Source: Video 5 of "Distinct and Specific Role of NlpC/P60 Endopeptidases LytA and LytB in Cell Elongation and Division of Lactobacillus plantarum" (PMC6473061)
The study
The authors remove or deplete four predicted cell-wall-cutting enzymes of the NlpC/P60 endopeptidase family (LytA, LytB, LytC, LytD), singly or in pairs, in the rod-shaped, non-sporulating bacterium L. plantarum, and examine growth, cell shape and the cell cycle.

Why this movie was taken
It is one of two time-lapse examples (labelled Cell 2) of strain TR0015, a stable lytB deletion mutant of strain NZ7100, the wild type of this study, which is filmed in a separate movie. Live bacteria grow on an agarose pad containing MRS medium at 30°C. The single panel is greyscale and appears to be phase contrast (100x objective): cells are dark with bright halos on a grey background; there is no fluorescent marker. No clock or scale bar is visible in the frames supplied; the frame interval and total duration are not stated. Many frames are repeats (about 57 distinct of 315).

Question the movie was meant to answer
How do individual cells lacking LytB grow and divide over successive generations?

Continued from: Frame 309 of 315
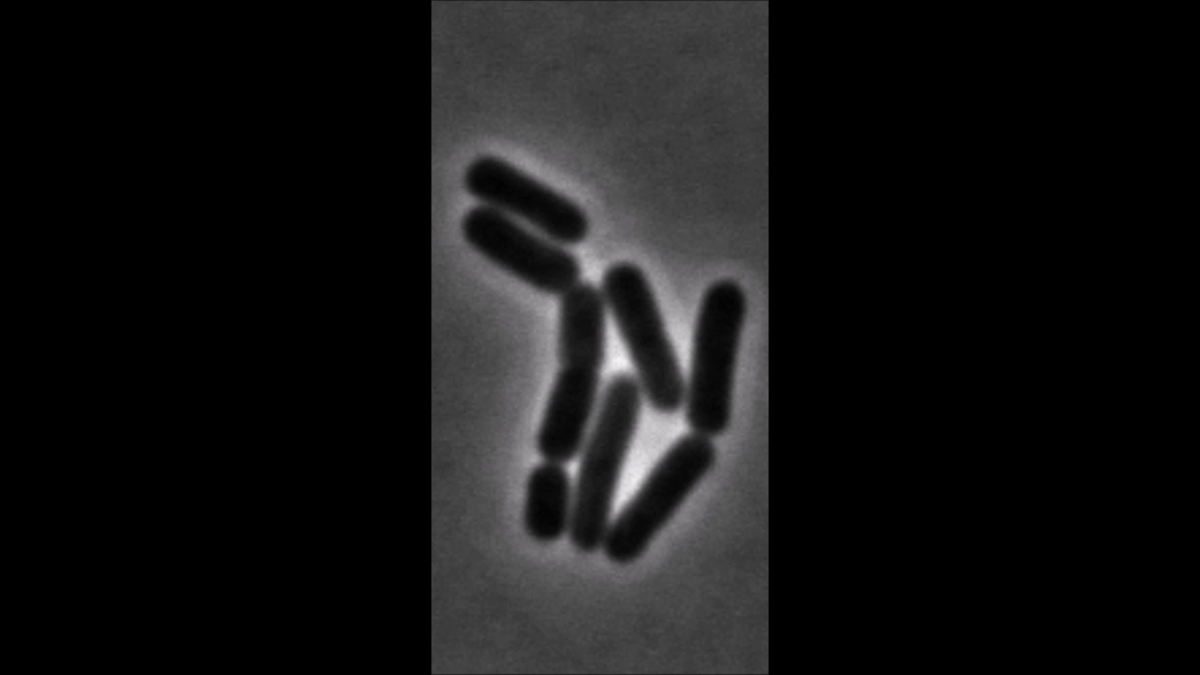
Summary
*L. plantarum* grows by inserting new wall along its cylinder while hydrolases cut old bonds. It divides by building a septum and then splitting it into two poles. Here two joined rods became nine compartments without LytB (no clock, so times are frame numbers). The founders elongated at steady width while folding at their joint (1–39). The lower one constricted near midcell (46–69) and hinged into two daughters (69–106), and the founders' link probably broke around 106–114. Those daughters formed new necks (174–204), giving four rods that kept growing. The upper founder behaved differently: a neck near its free pole cut off a round end (121–144), and another formed lower down (144–174), while its older midcell waist stayed unsplit to 309. The round end grew into a rod. Below that waist, two compartments in turn each lost about 15% of their length in a single image step (204–211 and 256–264) and stopped growing, without visible lysis. Above the waist, a younger division hinged open (271–301).

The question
The movie answers this partly. These cells keep rod shape, elongate and divide through at least two rounds without LytB, so it is not essential for those steps here (1, 69, 144, 271). Separation is often slow and hinge-like. The lower daughters still touch at 309, having begun another division by 174. The upper founder divides off-centre (144) and out of order, leaving an old septum unsplit, and two compartments arrest. In the separate wild-type movie, a waist becomes two rounded poles within about 15 frames and sisters slide past each other without folding; the lower founder here needs about 60 frames from waist to open joint. That comparison assumes the same capture interval and rests on very few cells. The other ΔlytB example also folds at its first joint, but shows no round end or sudden contraction, so only the hinging recurs. An earlier survey found no visible defect in lytB mutants and tied misplaced septa to LytA and final separation mainly to Acm2 (PMC3533731). Slow splitting of septa therefore fits LytB loss better than misplacement or arrest does. The movie lacks septum, DNA and membrane markers, so cause and frequency remain open.

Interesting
First, a nearly round, off-centre end became a growing rod (144–271). It probably inherited a chromosome, so mispositioned division need not be lethal. I am confident of the growth, not of the DNA; a nucleoid stain and an FtsZ fusion would test this.

Second, adjacent compartments were still lengthening, then shortened abruptly and stopped, while the cell across the unsplit waist kept growing (204–301). The second also darkened as it shrank and may have begun to lengthen again by 309. Successive turgor loss through wall damage could explain this, though tilt could mimic part of the shortening. I am fairly sure of the contractions and unsure of their cause. Propidium iodide, a membrane-potential dye and osmotic shifts would test it.

Third, two divisions hinged wide open from one side (69–106, 279–301) and another bent only 20–30° (189–309), whereas one neck first narrowed evenly (204). Local hydrolase activity or growth stress may break the septal rim unevenly. The hinging is clear; its link to LytB is not. Pulse-labelling with fluorescent D-amino acids, tagged Acm2 and LytA, and wild-type and complemented cells in microchannels could separate these causes.

